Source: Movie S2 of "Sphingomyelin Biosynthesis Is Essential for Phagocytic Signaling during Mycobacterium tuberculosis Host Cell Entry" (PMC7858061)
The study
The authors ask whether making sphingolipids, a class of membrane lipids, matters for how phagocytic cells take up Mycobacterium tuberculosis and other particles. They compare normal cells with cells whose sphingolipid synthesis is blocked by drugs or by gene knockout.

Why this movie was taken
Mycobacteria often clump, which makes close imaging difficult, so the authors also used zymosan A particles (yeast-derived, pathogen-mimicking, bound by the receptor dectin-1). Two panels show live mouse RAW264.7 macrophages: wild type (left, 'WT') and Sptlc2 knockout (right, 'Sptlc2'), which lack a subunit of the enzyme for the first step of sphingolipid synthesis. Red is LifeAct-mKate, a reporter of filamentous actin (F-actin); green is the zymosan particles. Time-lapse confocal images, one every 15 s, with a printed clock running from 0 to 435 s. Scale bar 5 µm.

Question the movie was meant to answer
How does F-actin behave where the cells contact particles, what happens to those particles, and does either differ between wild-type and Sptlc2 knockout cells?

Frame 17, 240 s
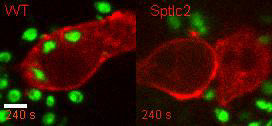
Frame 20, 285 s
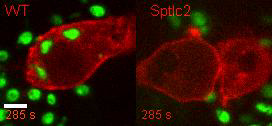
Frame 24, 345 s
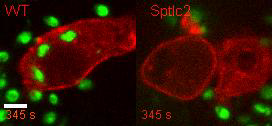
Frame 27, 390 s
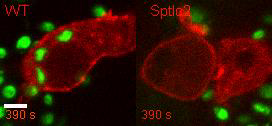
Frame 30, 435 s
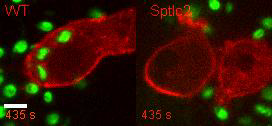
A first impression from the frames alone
The stalled knockout contact becomes a stalk-like actin mass standing off the cell body, as if the target is pushed away instead of surrounded. Frames: F-actin starts as a knob on the cortex, thickens to a plug by 285 s, and by 390-435 s is a broad ragged band above the cell outline, joined to it by a dim, tapering neck. The main particle stays on its outer side and ends farther from the cell body. Inference: polymerisation may push perpendicular to the contact, like a pedestal, instead of running along the particle surface. That differs from merely slow cup closure. Known: an ordinary cup advances along the target and clears actin at its base; here the base keeps or gains actin. The focal plane could hide a cup wall above or below.

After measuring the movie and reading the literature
Stalled uptake site rises on actin-rich bulge
In one sphingolipid-deficient macrophage, the actin under a yeast particle that is not swallowed grows, spreads part-way along the particle and rises about 2 µm from the cell, while the particle itself moves outwards by only about 1 µm, so an unfinished cup on a bulge fits better than a pedestal pushing the particle off.

The evidence is one contact in one knockout macrophage. Actin flow, force and the third dimension cannot be tested here.

A wild-type macrophage in this movie builds actin under a zymosan particle, covers 220 degrees of its outline by 75-90 s and draws it steadily inwards. In the knockout cell, a small actin knob sits under a blurred particle for nearly five minutes. From about 285 s it enlarges and rises, its peak moving from about 8.6 to 10.9 µm from the cell centre, joined to the cell by a dim neck that looks like a dome. The reader's description is right.

The inference that the target is pushed away instead of surrounded is only partly supported. The particle does move out, but less than the fixed-point measure of 1.5 µm suggests. The neighbour cell stays still, yet the knockout cell's lower body and two lower particles also shift upwards. Against the opposite cell edge the particle gains about 1 µm; against the cell's shoulder it rises only in the last two frames. The satellite particle scarcely moves. Meanwhile actin spreads along the main particle, from 0-40 to 100-140 degrees, and gets closer to its centre. That coverage resembles an intermediate wild-type cup, although at stricter thresholds it drops to 20-80 degrees. I read this as an unfinished, lopsided cup on a bulge. A cup wall outside the focal plane remains a serious alternative.

A raised contact is not unique to the knockout: in Movie S6 a wild-type cell holds zymosan on a waisted protrusion and engulfs it. But neither of the two wild-type particles tracked moved outwards. One of three knockout panels with other probes, in Movie S5, shows a necked protrusion against particles.

The paper reports that 40% of 30 knockout contacts fail and keep F-actin, and its Fig. 3D arrows this contact. Panel matching puts its last image at about 540 s, when the mass is still outside. The stand-off is displayed but not described in the passages read. Fig. S2E shows actin plugs under external particles in both genotypes.

Neutrophils push zymosan out 1.03±0.3 µm before engulfing it, close to the 1 µm here. Base actin persisting in arrested cups is known from PI3K-inhibited RAW cells. What is left is one measured example. Whether sphingolipid loss causes it is untested.

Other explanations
(a) Pedestal-like pushing instead of surrounding (about 12%). For: about 1 µm outward shift, similar to the neutrophil push-out of 1.03±0.3 µm (PMC3029235); 0 of 2 tracked wild-type particles move out; high-threshold coverage is low (20-80 degrees). Against: actin spreads along the flank and gets closer to the particle centre; the satellite is not displaced; no flow or force data.
(b) Focus or section effect, an out-of-plane ruffle or cup wall entering the plane (about 17% as main cause; it may contribute). For: blurred main particle, fading left neighbour, new sharp particles in frames 27-30, and the published later panel shows the mass apparently separate from the cell. Against: continuous rise over about 10 frames.
(c) Movement of the cell or field (about 5% as sole cause, but it explains part of the particle's shift). For: two lower particles move up 1.4 µm and the cell's lower body 1-4 px. Against: neighbour cell fixed; the particle still gains about 1 µm on the opposite edge.
(d) Label or compression artefact (<2%): label masked and signal extends beyond it.

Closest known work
Nearest opened: PMC3029235 (passages): human neutrophils push zymosan outwards 1.03±0.3 µm before engulfing it with a thick pseudopod; modelled as polymerisation force at the contact. Same: zymosan, outward movement of similar size (about 1 µm here). Differs: neutrophils, uptake completes, no sphingolipid defect.
PMC4634337 (passages): PI3K-inhibited RAW264.7 cells with LifeAct form shallow abortive cups whose base actin is not cleared. Same: cell line, reporter, persistent actin. Differs: IgG targets; no outward movement in the passages read.
PMC6032007 (passages): F-actin-rich stalks and stalled cups in receptor-transfected RBL-2H3 cells. Differs: cell and receptor.
PMC13142426 (passages): stalled cups in Myo1e/f-null RAW cells. Differs: premature ring contraction.
PMC6310289 (search abstract only): bacterial pedestals, effector driven.
Left as new: only one raised, unresolved contact in a sphingolipid-deficient macrophage, with its size measured.

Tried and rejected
Single-threshold centroids merged main and satellite particles; the two-Gaussian fit used instead is unstable near frames 8-12. Column-wise cortex detection picked the band and was dropped. My first statement that the particle moved about 1.5 µm used a fixed point; correcting to cell landmarks cut it to about 1 µm. My first statement that cell movement is unimportant was too strong: lower particles and the lower cell body also shift upwards. The coverage test was then run on the wild-type cup as positive control and found it (220 degrees), but showed the knockout value depends on threshold. A drift script failed part-way in a check and was rerun in a check. Wild-type S6 tracking used printed blob positions, linked by eye. Searches 22, 23, 24, 32 and 34 gave related stalled, stalked or pedestal cases; search 33 gave the outward-push precedent.

